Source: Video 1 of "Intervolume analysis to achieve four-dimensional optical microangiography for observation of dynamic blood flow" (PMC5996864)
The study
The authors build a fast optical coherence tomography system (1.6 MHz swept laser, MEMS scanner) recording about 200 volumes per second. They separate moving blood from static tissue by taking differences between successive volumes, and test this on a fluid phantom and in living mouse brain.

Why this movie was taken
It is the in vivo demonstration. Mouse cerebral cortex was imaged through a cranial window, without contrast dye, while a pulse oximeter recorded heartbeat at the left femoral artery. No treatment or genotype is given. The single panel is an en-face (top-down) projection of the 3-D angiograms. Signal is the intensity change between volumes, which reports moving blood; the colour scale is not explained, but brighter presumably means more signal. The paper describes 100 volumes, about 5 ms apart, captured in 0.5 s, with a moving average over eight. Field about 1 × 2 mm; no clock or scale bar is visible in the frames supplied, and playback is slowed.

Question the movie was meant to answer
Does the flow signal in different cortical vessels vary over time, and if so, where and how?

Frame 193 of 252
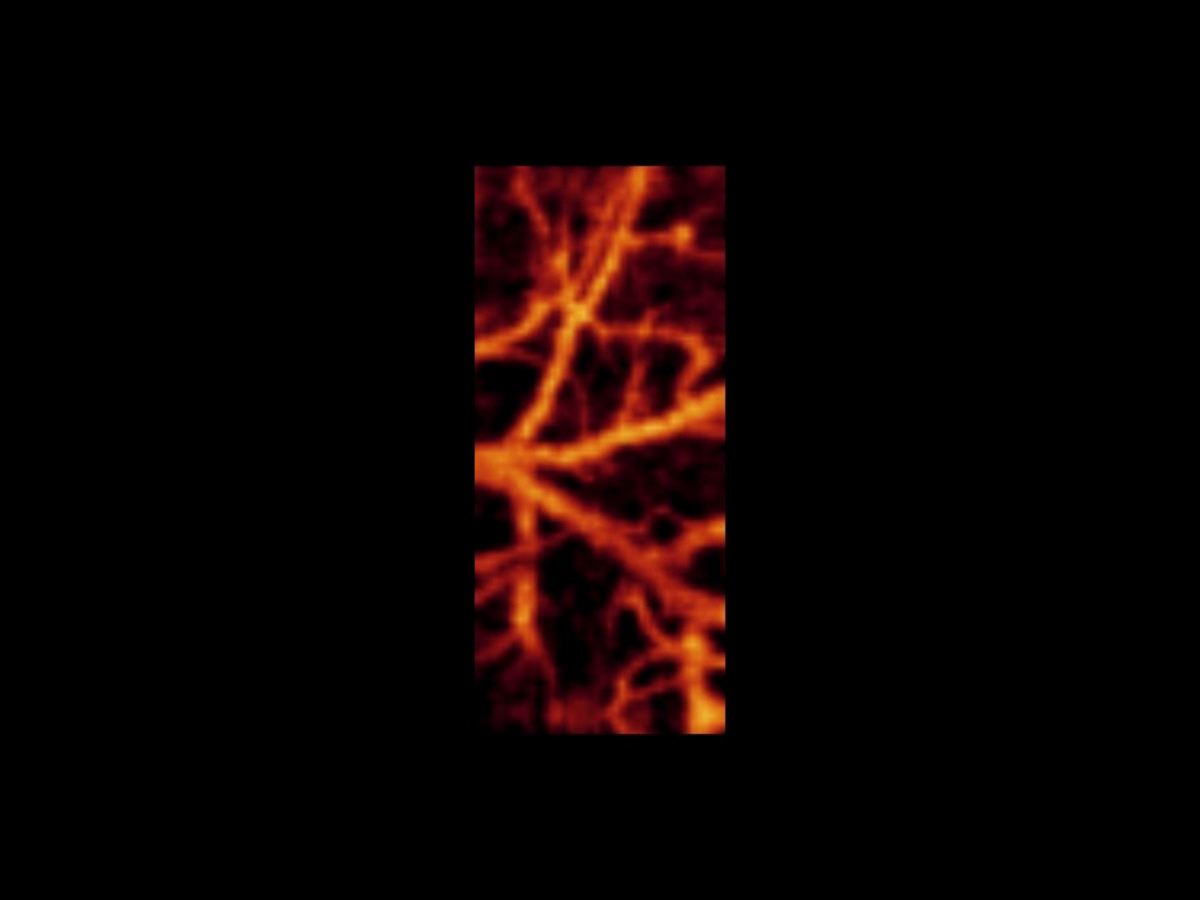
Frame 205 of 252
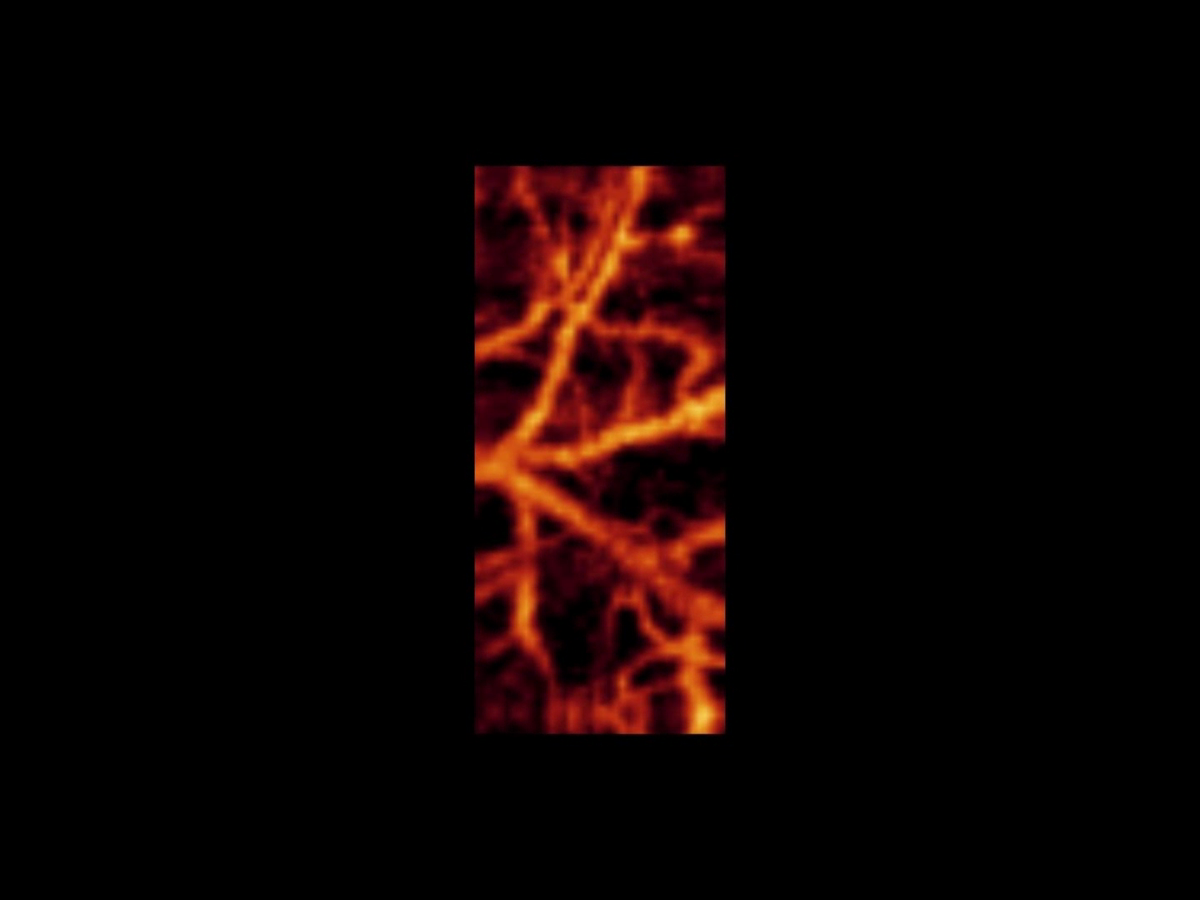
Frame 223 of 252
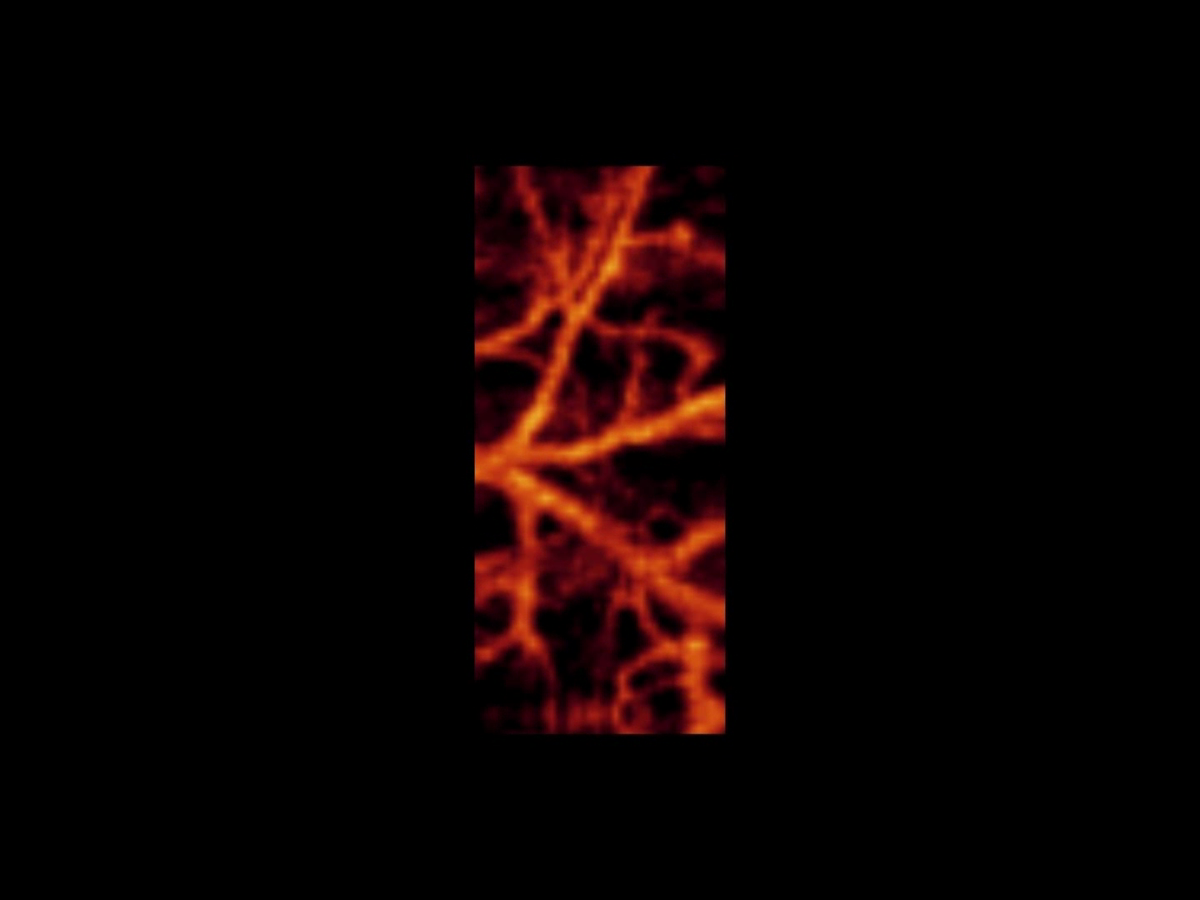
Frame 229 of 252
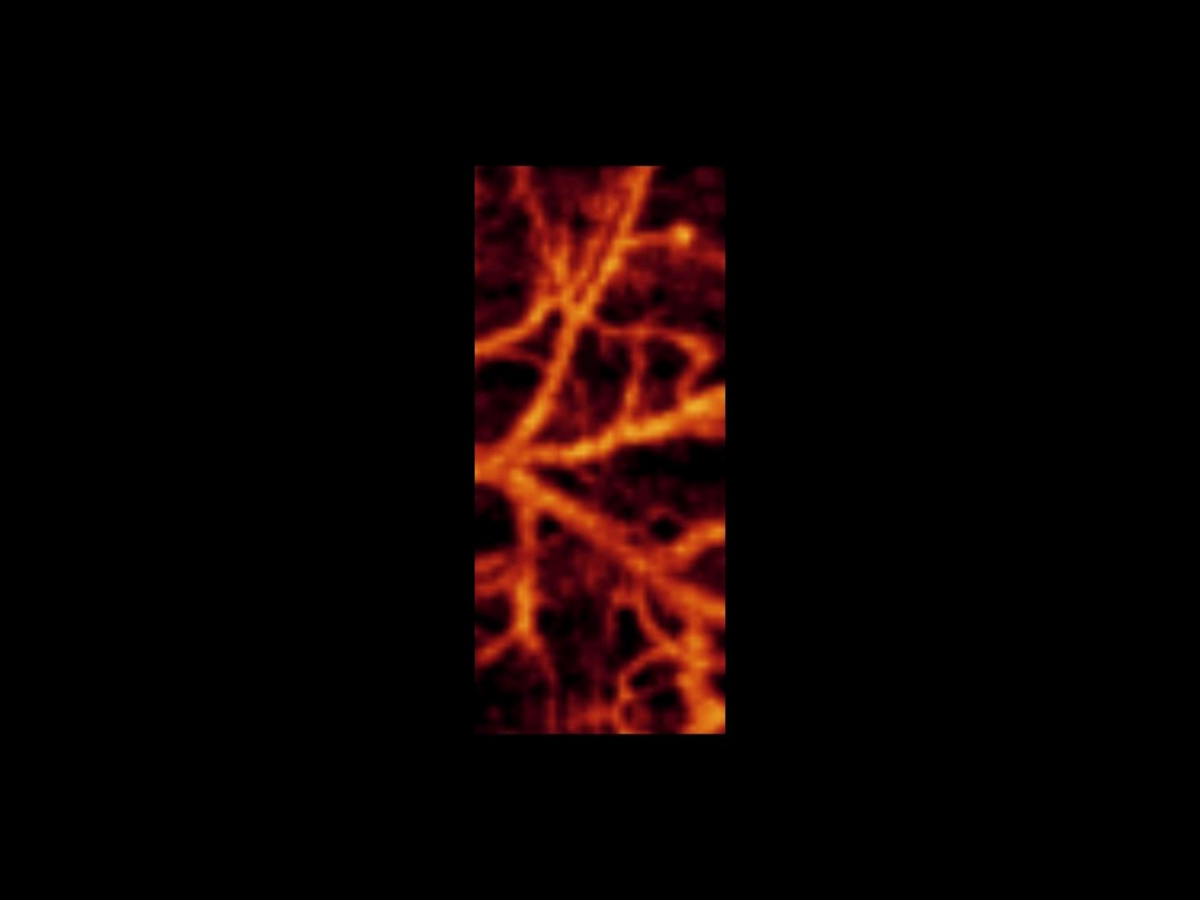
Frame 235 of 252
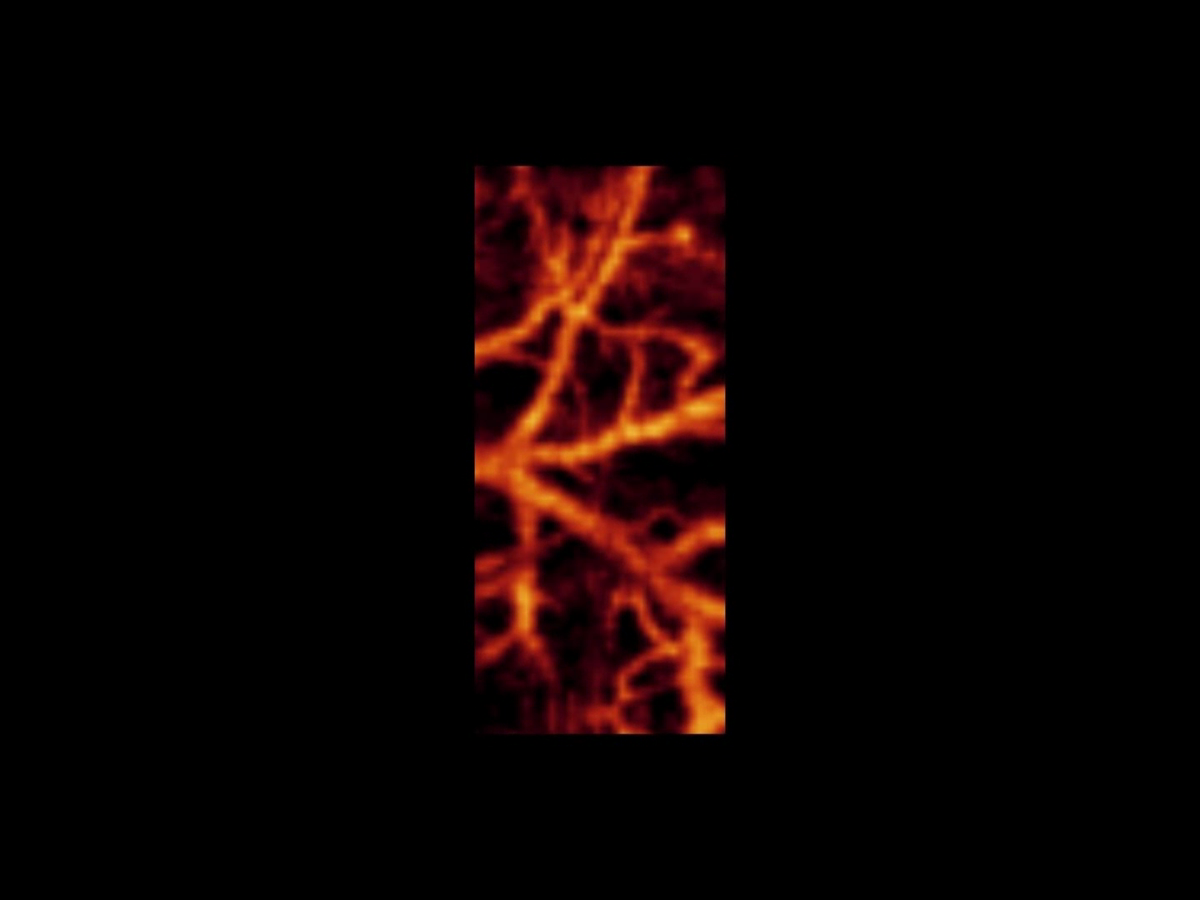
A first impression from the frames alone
The focal burst site stays elevated far longer than the averaging window, with a diffuse patch growing beside it. Seen: the trunk is already bright here at 193-205, peaks as a compact spot at 212-219, and remains the brightest stretch of that limb through 229-248. It was also bright around 71-73. From 205 a faint patch appears on the adjacent tissue side, persists through 223-235 and is strongest against the trunk wall at 247. This revises the note that the burst was mostly gone. If timing is even, this lasts about 110 ms, against a 40 ms average, so one red-cell cluster or speckle event held by the average cannot explain all of it. Inference: a side vessel may join or dive from the trunk here, with slow branch flow becoming detectable beside it. Banded motion, or a shadow or multiple-scattering tail spread by projection, could also contribute, since haze is raised elsewhere at this level.

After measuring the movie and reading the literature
Lingering glow beside vessel is a scan-wide stripe
In one fast optical blood-flow movie of a mouse brain, a patch that seems to grow beside a vessel is mostly one of four evenly spaced stripes crossing the whole picture; a very short bright spot in the vessel is left over, and a hidden side vessel is not needed but cannot be tested.

First the limits: this is one site in one movie, and the unaveraged volumes and depth slices that could settle a side branch are not available.

The reader saw one place on a surface vessel of mouse cortex stay bright for longer than the averaging window while a patch grew beside it. The brightness is there. The side-branch reading is not supported.

The movie has 42 distinct images, each repeated six times, with an averaging overlap of about 2.5-3 images. The spot rises from 310 (SD 23) to 484 at frames 217-222, then stays at 374-410 to the end.

The control is tissue at the same height. The patch rises with tissue far to the right (r = 0.96) and across the trunk (r = 0.98), beginning near frame 175. It is one of four full-width bands, at heights 105, 262, 415 and 559 pixels, that rise together at a spacing of 152 pixels. Blood flow has no reason to make such a ladder. Given a scan of about 5 ms per volume, the spacing means roughly 740 Hz; vibration or a registration fault is my inference, untested.

Does the band also explain the vessel? Mostly, I think. Vessel signal follows haze in its own row in 45 of 46 rows and not haze 200 rows away. After subtracting it, the spot stands 2.8-5.7 SD above baseline at frames 205-222 and only 0.9-1.7 SD later. In the late images 5 of 33 discs on other vessels of the same band rose at least as much.

Several results pull the other way. Vessels brightened with only two of the four bands. On a squared intensity scale the spot's late rise exceeds all 33 discs. Its contrast with trunk outside the band stays raised. So some persistence of local signal remains possible.

The compact peak is the one strong local residue: the second largest of 82 focal events, of which 11 last as long. Red-cell or speckle fluctuation is the ordinary reading, not proven. Haze at the right wall exceeds haze farther out by 26 units; scans of other places and windows reach 24-52, and scattering around the trunk could supply it. The trunk barely moves and the averaged map shows no branch.

The paper mentions neither spot nor bands in its text or five figures. The nearest paper opened, PMC7490763, describes motion lines periodic along the slow axis in skin. What is left is a caution: in this movie, compare a point with its own row before calling a change flow.

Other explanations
1. Side vessel joining or diving at the spot (about 4%). For: focal burst, right-wall excess, residual late rise on one scale. Against: the averaged en-face map (Fig. 4a) shows no branch; the patch rises with the opposite side and with 3 distant bands. No depth data, so not excluded.
2. Multiple-scattering tail or blur added to the stripe (about 50% as a contributor to the near-wall excess, under 5% as the main cause). For: strongest near the wall and also raised among the left bundle. Against as main cause: far tissue rises almost as much.
3. Trunk shift or widening (under 3%): half-maximum edges change by at most 2-3 px, -8..+9 early to -8..+11 late.
4. Red-cell or speckle fluctuation for the u34-36 peak (about 70%). 11 of 82 focal events in the movie last 5 images or more and 27 of 82 last 4 or more. Against a single held volume: 5 images exceeds one averaging window. A true local flow change is not separable from speckle here.

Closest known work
Nearest opened: PMC7490763 (passages). Bulk tissue motion in projected OCT angiograms gives thin horizontal lines over vessels, periodic along the slow axis. Same: full-width periodic lines over vessels and vessel-free tissue. Differs: human skin, slow scan, heartbeat period; here the spacing implies a far faster period, cause unknown. Left as new: only that this movie contains such stripes.
PMC6042878 (passages opened): OCT angiography is not a pure flow measure; multiple scattering and bulk motion matter. No focal burst.
PMC8126744 (passages opened): review of banding and motion artefacts in retinal OCT angiography; other causes.
PMC7254351 (not opened, abstract): scattering tails under large brain vessels.
PMC7658245 (not opened, abstract): red-cell passage makes OCT intensity fluctuate.

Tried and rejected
Trunk shift or widening as cause of the patch. A global display change: bands rise much more (32-81) than rows between (4-11). One volume held by the average: burst broader than one window. A stripe that brightens every vessel it crosses: failed, 2 of 4 bands, so that general claim was dropped. Exact clock: my traces of the paper's three points did not visibly match its curves, so about 11 ms per distinct image is inferred from 0.45-0.5 s over 42 images; overlap modelling allows 2-3 volumes per image. Periodicity of stripes in single images is moderate (autocorrelation 0.42-0.56 near 153 px in five of six images, absent in u25).

